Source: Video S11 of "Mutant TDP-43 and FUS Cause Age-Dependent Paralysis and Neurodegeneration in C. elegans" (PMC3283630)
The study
The authors made transgenic worms that express full-length, untagged human TDP-43 or FUS, wild type or carrying an ALS-linked mutation, in the 26 GABAergic motor neurons from the unc-47 promoter. They examine movement, lifespan, neurons and protein solubility.

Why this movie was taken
It belongs to a liquid-culture motility assay. The worms here are unc-47p::GFP animals, which express GFP in the same neurons and carry no TDP-43 or FUS transgene. This is the time 0 recording; a separate movie shows this strain after 6 h in liquid. Age-synchronized young adults were placed in 96-well plates (20 µl and 20-30 worms per well), at 20°C on a shaker. Single greyscale stereomicroscope view of a well; GFP fluorescence is not shown. The methods state 300 frames per second, but whether the file plays in real time is unsure. No clock or scale bar is visible.

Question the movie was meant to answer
How do worms of this strain move, if at all, at the start of liquid culture?

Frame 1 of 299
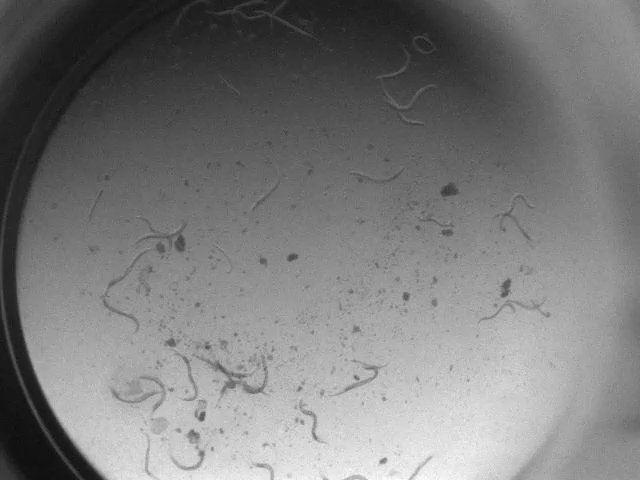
Each worm in this well is a swimmer driven by a small motor circuit. Along the body, cholinergic motor neurons excite muscle on one side while GABAergic D-type neurons relax the opposite side, so a bend forms and passes along the animal. Of the 26 GABAergic neurons, 19 are these D-type cells; the others serve mainly head movement and defecation, and one promotes sleep. Here they carry only GFP, so the strain tests whether the promoter and a foreign protein are tolerated without TDP-43 or FUS. In other work, healthy adults placed in liquid switch from crawling to thrashing, with alternating C-shaped bends at roughly two per second. The recording asks whether these animals do so at the start of culture, giving a baseline for the 6 h movie.

The worms are spread through the well, singly and in overlapping groups, among clumps that are probably bacterial food. Many hold smooth C-shaped arcs, others are S-shaped or nearly straight, and one is curled into a ring. This mix fits unsynchronized animals caught at different phases of swimming, and the bodies show no obvious common contracted or rigid posture. A single frame cannot separate active bending from a held pose, so motility remains to be shown.

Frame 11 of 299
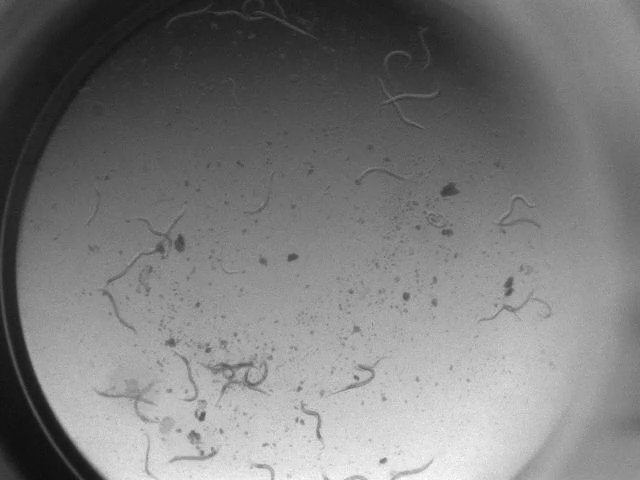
Many of these worms are actively swimming: their body-wall muscles switch which side is contracted within this short interval. An isolated worm in the upper middle of the well goes from one C-shaped bend, through a shallow S, to the opposite C in about seven frames. Its neighbour also reverses curvature, and the ringed animal uncoils. Nearby food clumps stay almost still, so flow alone cannot explain these changes.

Such reversals imply working alternation of excitation and relaxation. In other work, loss of GABA signalling slows rapid undulation more than it abolishes it (PMC7986531), so a bend reversal alone does not prove intact D-neuron output. A half-cycle in about seven frames would mean roughly 20 cycles per second at 300 frames per second, implausible for this worm; about 30 frames per second probably fits better.

Activity is uneven: two S-shaped worms in the lower well barely change posture, and neither do an arched worm beside the lower-left cluster and a nearly straight one at the lower edge. They may be pausing or moving slowly; this interval is too short to call them paralysed.

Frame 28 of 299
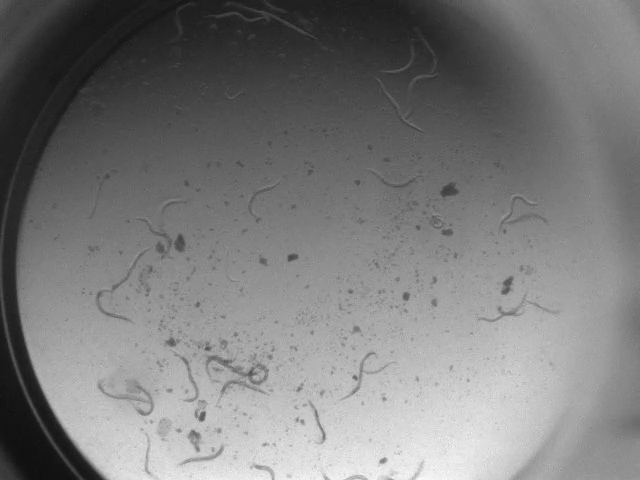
The best-resolved swimmer is cycling its body wall repeatedly. This isolated worm in the upper middle goes from an arch to the opposite bend, back through a shallow S to an arch, then to the opposite bend again, so one cycle takes about 13 frames. At the inferred 30 frames per second this is a little over two cycles per second, near the normal thrashing rate; at 300 it would be over 20.

Sustained alternation suggests that excitation and relaxation keep trading sides, with proprioceptive feedback probably helping to pass each bend along the body. The neighbouring worm reverses more slowly, taking about 22 frames to return to the same bend, so the animals keep separate rhythms rather than being rocked together.

One of the two quiet S-shaped worms now straightens its upper bend, which argues against paralysis; the other still holds its S. In the lower-left cluster, a worm tightens into a ring and holds it, perhaps a deep bend or entanglement. A small worm among food particles right of centre is coiled for most of the interval too.

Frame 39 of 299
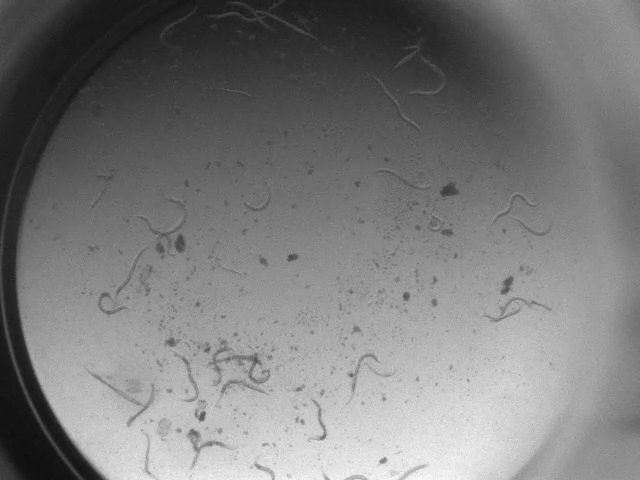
The swimmers keep alternating their bends, and a deep bend that looked held now proves reversible. In the lower-left cluster, the ringed worm stays coiled until about frame 37, roughly 20 frames in all, then opens into a hook. Its muscles can therefore release, which argues against a fixed spasm or permanent entanglement, although a neighbour may have briefly hindered it.

The isolated upper-middle swimmer goes from one C to the opposite bend within about 7 frames and is returning through a shallow S by the end, supporting a cycle of roughly 14 frames. Its neighbour and a worm near the lower edge also reverse. At the lower left, two overlapping worms separate as one opens from a deep U to nearly straight and the other straightens from its own bend, so what might pass for a single folded body is a pair.

At the left, a worm tightens into a ring against the end of a nearly straight neighbour that does not move with it; contact alone sets off no visible bending in that neighbour. One quiet lower worm regains its S; the other still barely moves, so activity remains uneven.

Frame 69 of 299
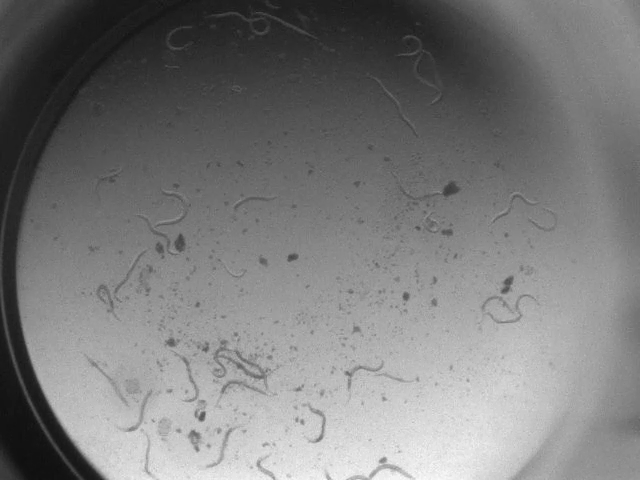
The rapid swimmers keep their rhythm, so the alternation of excitation and relaxation is sustained rather than a brief burst. In the lower-left pair, the left worm hooks one end, partly unbends and straightens, then does it all again, with matching postures about 15 frames apart. The isolated upper-middle swimmer also continues through deep opposite bends, every 13-14 frames. At the inferred 30 frames per second, both make about two cycles per second. Most animals travel little, so much of this effort is thrashing in place.

Other worms use their muscles differently. The worm curling at the left closes into a ring by about frame 49, holds it for roughly 15 frames, then loosens it into an elongated loop, while the straight worm touching it stays as it was. A one-sided contraction that lasts longer than a swimming cycle and then eases is a slow bend rather than spasm. One quiet lower worm shifts gradually from S to C, as if its motor drive is low but present. The other still holds its S, and a nearly straight worm at the upper right barely changes; pausing and impairment remain indistinguishable for both.

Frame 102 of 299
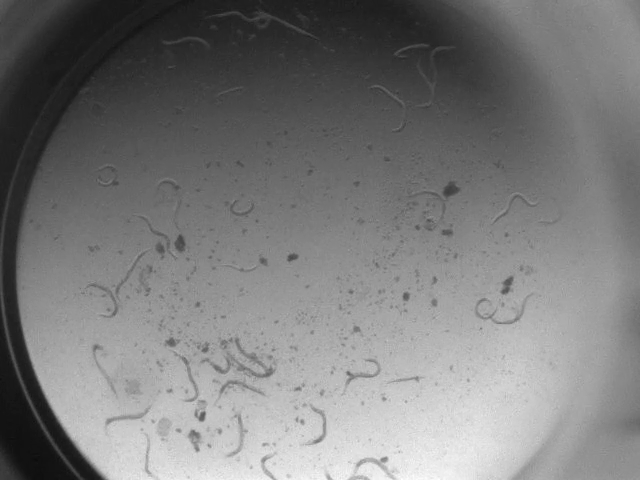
The swimmers maintain their alternating muscle drive, and one animal whose condition was unclear now shows that it can bend. The nearly straight worm at the upper right curves progressively, ending in a hook, so its earlier stillness was not complete paralysis; it was probably a pause or low drive.

In the lower-left pair, the left worm repeats its hook at roughly 13-15-frame intervals, while the right worm alternates opposite bends over about 20 frames. Neighbours therefore run at different rates, as expected if each animal's own circuit sets its rhythm. The isolated upper-middle swimmer holds its 13-14-frame cycle and creeps toward the coiled worm among the food particles. Its slower neighbour, left of centre, returns to the same bend only after about 20 frames, and this time curls almost into a ring.

At the left, the loosened coil uncurls and rebends into a hook while the straight worm it touches stays in place.

The quiet lower worm still holds its S, and an arched worm near the right edge barely changes, so activity remains uneven without any manipulation by TDP-43 or FUS.

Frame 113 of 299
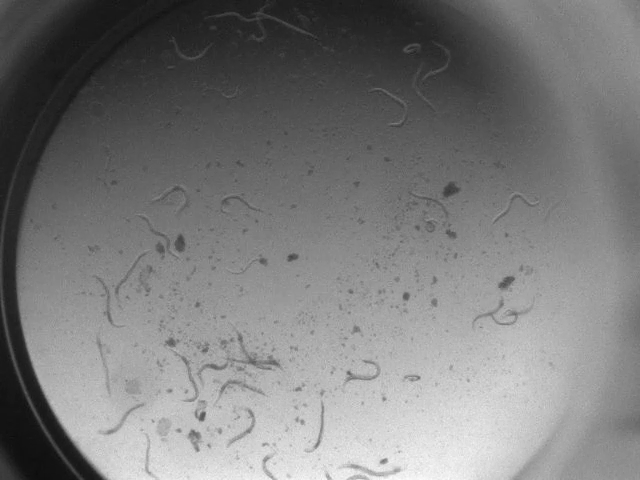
The active worms go on trading muscle contraction from side to side, and tight coils again prove to be brief phases of the stroke. The near-ring of the slower swimmer left of centre opens within about five frames, then bends into the opposite arch. The ringed worm of the touching pair on the right also unrolls, into an open curve. Of two worms near the lower edge, the left one goes from one bend to its opposite and is bending back within about 12 frames, part of a cycle of about 17, or a little under two per second at the inferred 30, while its neighbour only straightens.

At the far left, a hooked worm relaxes almost straight and another swings from a hook into a shallow S. The unmoved worm touching the second shows that contact with a swimmer does not force motion.

A few animals appear strikingly short or compact, probably because they bend partly out of the viewing plane, so their strokes are easily undercounted. The quiet lower worm, the arched worm near the right edge and the upper-right worm, now in its hook, barely move, consistent with pausing or low drive.

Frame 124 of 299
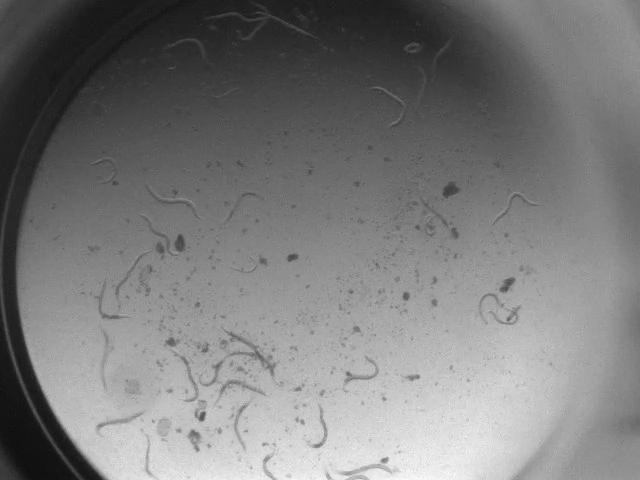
The swimmers continue to alternate muscle contraction between sides, and neighbours still do so at their own pace. Of the two worms near the lower edge, the left one deepens one bend, passes through a nearly straight posture and reaches the opposite bend within about nine frames. Its neighbour only builds a slow hook. The worm near the top left inverts its C. The swimmer left of centre closes into a deep hairpin and opens almost straight in about four frames, so release of the contracted side can be fast.

At the far left, one animal hooks an end and then relaxes it into a shallow curve, while the worm above sharpens its bend into an L. The unmoved worm beside that one again argues against flow driving the motion. A faint worm in the upper left fades while it straightens and shows again as a C, probably by moving through the plane of focus, so some animals will escape any count.

The arched worm near the right edge and the hooked upper-right worm barely change. Their pauses, if that is what they are, outlast several swimming cycles.

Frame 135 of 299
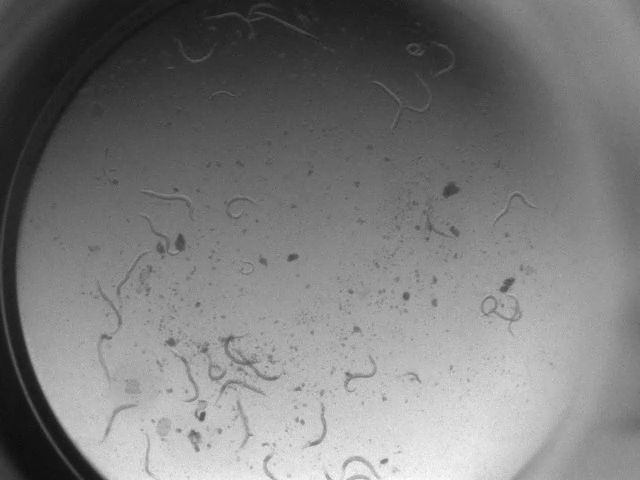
The active worms keep alternating muscle contraction, and their speeds differ clearly. Near the lower edge, the left worm of the pair flips to its opposite bend within about five frames and is nearly straight again by the end, while its neighbour merely holds and then eases its hook. At the far left, the L-shaped worm takes most of the interval to unfold and bend its lower end the other way. Each circuit probably sets its own pace.

Deep coils form within the ongoing strokes. The swimmer left of centre straightens, then curls into a near-ring, and a small worm in the lower-left cluster closes into a ring. A compact worm also closes and stays closed, so its release is not yet shown.

A moving neighbour swings against or across the hooked upper-right worm, which eases only gradually. In other work touch often provokes escape, but these two may lie at different depths. The arched right-hand worm and the lower S-shaped worm still hold their poses.

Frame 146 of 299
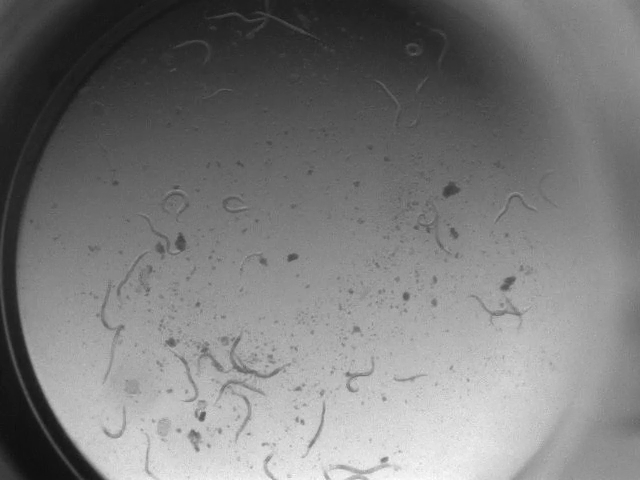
The active worms keep alternating which side contracts, and coiled animals again release into the opposite bend. A small ringed worm left of centre uncurls, passes through an S and reaches the opposite arch in about nine frames, while the ringed animal in the lower-left cluster opens into an S. A whole-body flip would not need that S: one end adopts the new bend while the rest still holds the old. A worm at the lower far left shows the same staging, its upper bend fading as an opposite hook builds at its lower end. Proprioceptive coupling between neighbouring motor neurons probably contributes, though I cannot tell head from tail.

The top-left worm also inverts its C, and one of the touching right-hand pair uncoils. At the upper right, the moving neighbour swings clear of the hooked worm, which eases only slightly, so there is still no clear escape response. A tiny ringed worm nearby remains closed, and the lower S-shaped and right-hand arched worms stay still.

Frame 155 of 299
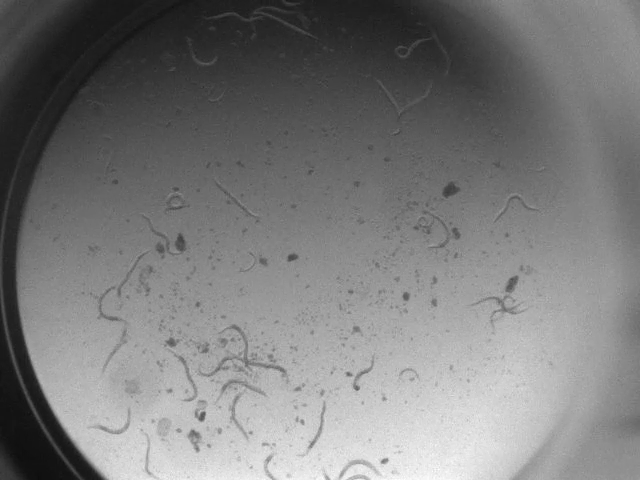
The active worms keep passing contraction from side to side, and one shows the bend travelling rather than simply flipping. At the lower far left, the hook that had built at one end moves along the body toward the other, while the first end straightens outward. This fits motor drive handed from segment to segment, probably with proprioceptive help.

Half-strokes of about nine frames recur: the left worm of the lower-edge pair goes straight and bows the other way, the top-left worm inverts its C through an S, and a small worm by the central food clump does the same. One of the touching right-hand pair also reverses. A hairpin-bent worm left of centre opens within about five frames, then stays nearly straight for the last few, so its next bend is not yet shown.

The tiny ringed worm at the upper right now partly unwinds, so its coil was not fixed. The lower S-shaped and right-hand arched worms still hold their poses.

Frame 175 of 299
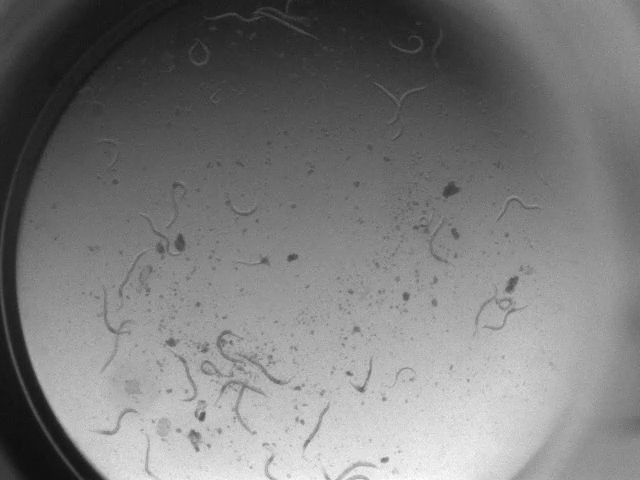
The swimmers still alternate their muscle drive, and the former hairpin worm left of centre is stroking regularly. It bows into a C, flattens to a slight arch and bows the same way again about 13 frames later, so its muscles were not exhausted by the deep bend. The isolated swimmer from the upper middle has moved past the coiled worm among the food particles and keeps reversing just right of centre.

Coiling varies in duration. In the lower-left cluster, a small worm closes into a ring within about seven frames and only starts to open at the end, while one of two larger overlapping neighbours turns its arch into the opposite hook. One of the touching right-hand group rings and reopens sooner; a smaller ring beside it stays closed. The tiny upper-right worm fully uncoils, then curls its other end, so its bending is not confined to one region. The top-left worm closes and stays looped, perhaps a longer hold of contraction on one side.

A lower-left swimmer that had been alternating bends now only eases slowly from a C into an S, so rapid stroking can give way to slow bending. The lower S-shaped worm remains still and the right-hand arched worm nearly so.

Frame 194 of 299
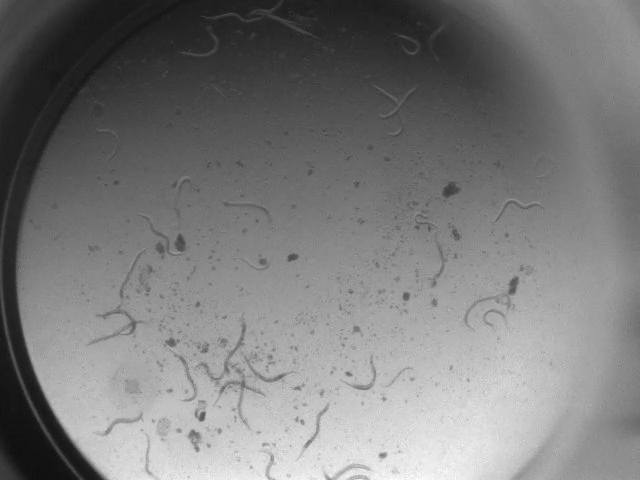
The swimmers maintain their alternating drive, and the top-left worm's closed loop proves releasable: it opens within a few frames, straightens, then takes up a new bend. A sustained deep contraction can therefore give way to ordinary stroking, arguing against fixed spasm. The former hairpin worm left of centre completes a cycle of about 13 frames, with a shallow opposite bend between two matching bows. A small worm beside a stationary food clump inverts its arch in about nine frames. Rhythm in these animals is thus holding late into the recording.

Coils elsewhere also loosen, more slowly. The worm that has been coiled among the food particles right of centre for most of the recording opens over about 15 frames into an S, so even a very long one-sided contraction can fade. In the lower-left cluster, the small ring unwinds into an S, and the two larger bodies draw apart; one uncurls and extends while the other bows.

Not every rhythm lasts: the lower-left swimmer that had slowed keeps only a slowly changing S. The lower S-shaped worm remains still. The right-hand arched worm gradually lifts one end into a second shallow bend, so its drive is low rather than absent.

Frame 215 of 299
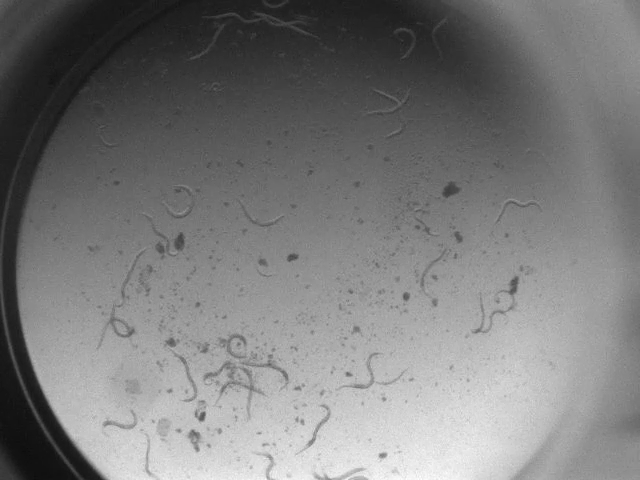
The swimmers keep a regular alternation of muscle drive, and two separate animals now share nearly the same period. The former hairpin worm left of centre and a worm right of centre both bow one way, invert by about frame 202, return by 208 and invert again by about 216. Each cycle takes about 14 frames, or roughly two per second at the inferred 30. The small worm beside the central food clump takes nearer 20 and holds its arch longer.

In the lower-left cluster, the extended worm hooks its upper end and winds most of its body into a spiral over about 14 frames, while the worm lying against it stays open. Contraction on one side probably outlasts its usual switch along much of that body; its release is not yet shown. A far-left worm also seems to close into a loop, though overlap is possible.

The S-shaped worm beside the spiral stays still. The arched right-hand worm slowly turns its far end downward, so weak local drive continues there, far slower than the swimmers' strokes.

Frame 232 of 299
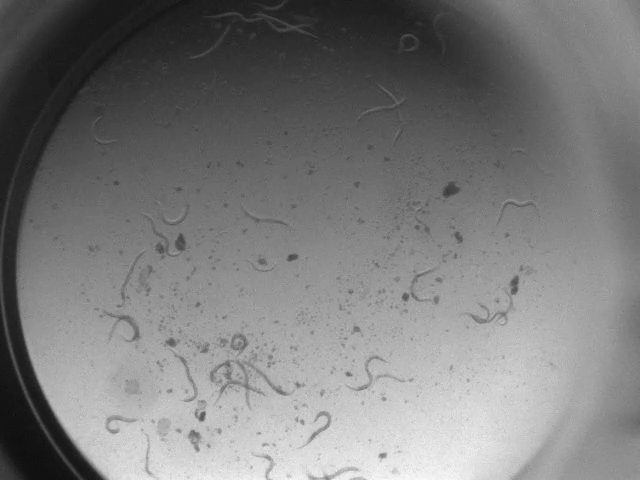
The swimmers keep their two-beat-per-second drive late into the recording. The worm left of centre bows, inverts by frame 223 and returns to its bow by frame 229, again about 14 frames per cycle, and the worm right of centre repeats its hook after a similar time. A near-ringed worm above the far-left group straightens and bows back the same way over about 17 frames, as does the small worm by the food clump. These strokes may be asymmetric, or partly out of plane.

The closed far-left loop resolves into two crossing bodies, one then bowing into a hook, so overlap explains at least part of the loop I described earlier.

Slower bending continues alongside. The spiral stays closed and may tighten, while a hooked worm next to it straightens. A lower-left worm gradually deepens one hook, and an upper-right worm closes into a ring by frame 223 and holds it. Prolonged one-sided contraction is likely, but neither coil has yet been seen to release. The S-shaped and arched worms remain nearly still.

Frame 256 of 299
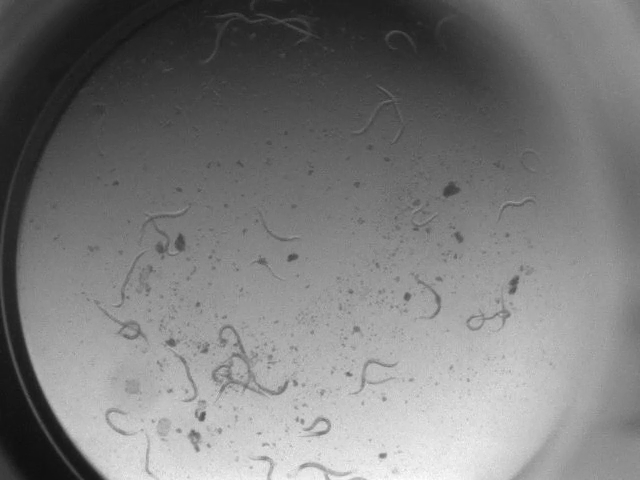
Both coils whose release was in doubt now open, so neither was a fixed spasm. The upper-right ring unrolls within a few frames, extends, then hooks again. The spiral stays closed until about frame 240, then loosens over some 16 frames into an open hook. One-sided muscle activity can therefore persist and then fade, quickly in one animal and slowly in the other. The lower-left hook also relaxes, into an open C.

The swimmers keep trading sides. The worm left of centre repeats its stroke about every 13 frames; the one right of centre takes nearer 16. The worm above the far-left group and the small worm by the food clump, which had seemed to bow one way only, now invert clearly, so neither is confined to one-sided bending.

The arched right-hand worm slowly flattens one of its bends while the other deepens, weak drive rather than complete paralysis, while the S-shaped worm beside the spiral still holds its pose.

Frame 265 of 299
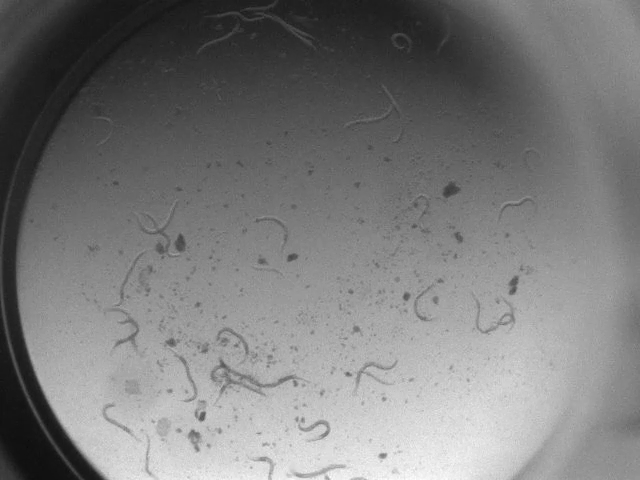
The swimmers continue to hand contraction from one side to the other. The worms left and right of centre each pass through a nearly straight posture and reach the opposite bend within about nine frames. The small worm by the food clump instead cups into a U by frame 261 and almost flattens by the end. The differing phases again suggest a separate rhythm in each animal.

Deep bends form and release within the same interval: one of the touching right-hand pair opens its ring into a U, while the upper-right worm re-closes its hook into a ring, so its earlier release was not the end of coiling. The lower-left open C straightens most of its length but keeps one end curled, probably because local drive there fades later.

In the lower-left cluster, the former spiral remains an open hook as an overlapping body straightens away from it. The S-shaped and arched right-hand worms barely change, so neither's pause is resolved.

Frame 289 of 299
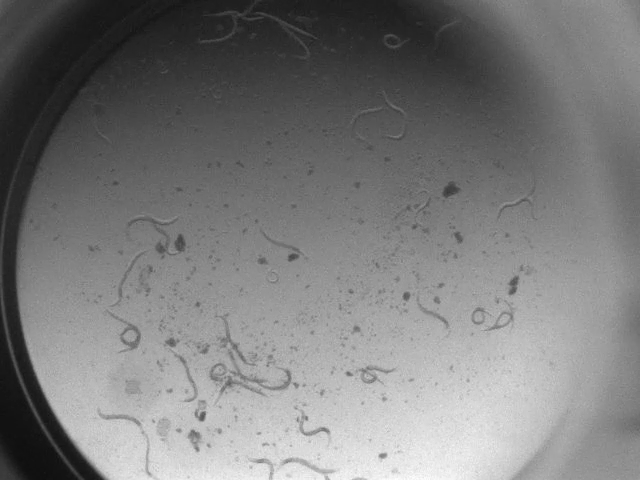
The swimmers still alternate muscle drive on a regular beat, while several others hold one-sided bends for longer. The clearest rhythm is in the worm above the far-left group: it goes from a U to an arch and back over 16 frames, reaching a matching arch at the end. The worm left of centre inverts on a slightly faster beat, about 14 frames, while the one right of centre now takes 18-19, so its stroke has slowed though it still bends fully to both sides.

The small worm by the food clump flips from an arch to a cup within about eight frames, then curls into a tight ring by frame 285 and stays closed. One of the touching right-hand pair rings by frame 277 and holds, and the upper-right ring persists. Contraction probably outlasts its usual switch in these animals. Coiling thus occurs without TDP-43 or FUS, so it is part of the baseline.

Release continues too: the former spiral straightens fully by frame 285, while the lower-left worm bends the other way. The S-shaped worm remains still; a swimmer comes up against the arched one, so its change is hard to judge.

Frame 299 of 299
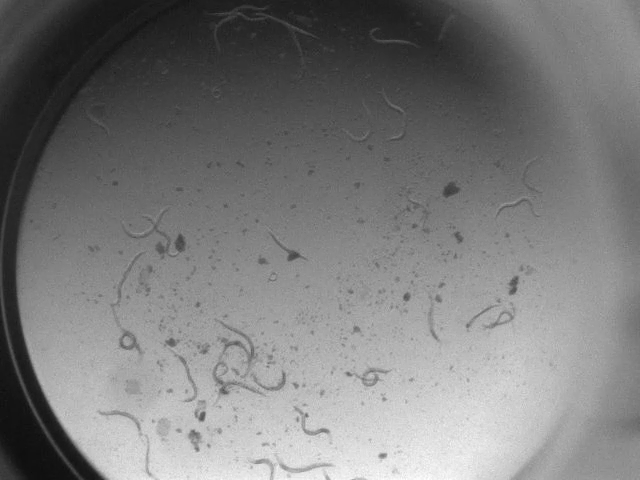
The swimmers end the recording still alternating muscle drive, and two of the coils that were being held now release. The upper-right ring opens from about frame 291 and is a loose hook by the end. The ringed animal of the touching right-hand pair unrolls into a shallow bow, so neither contraction was a fixed spasm. The small worm by the food clump stays ringed, so its release is not shown. A far-left loop also stays closed, with a second body crossing it.

The worm above the far-left group deepens its arch, passes through an S and reaches a U within 10 frames, again a staged handover along the body. A lower-edge worm also inverts its arch. The right-hand arched worm keeps its pose as the swimmer against it moves clear; its slow reshaping earlier shows that it can still bend. The lower S-shaped worm remains still, so pausing and impairment stay unresolved for it.

At time 0, then, most resolvable worms bend actively, the fastest at roughly two cycles per second if playback is 30 frames per second. The promoter and GFP evidently permit vigorous swimming, though subtler effects are untested here.

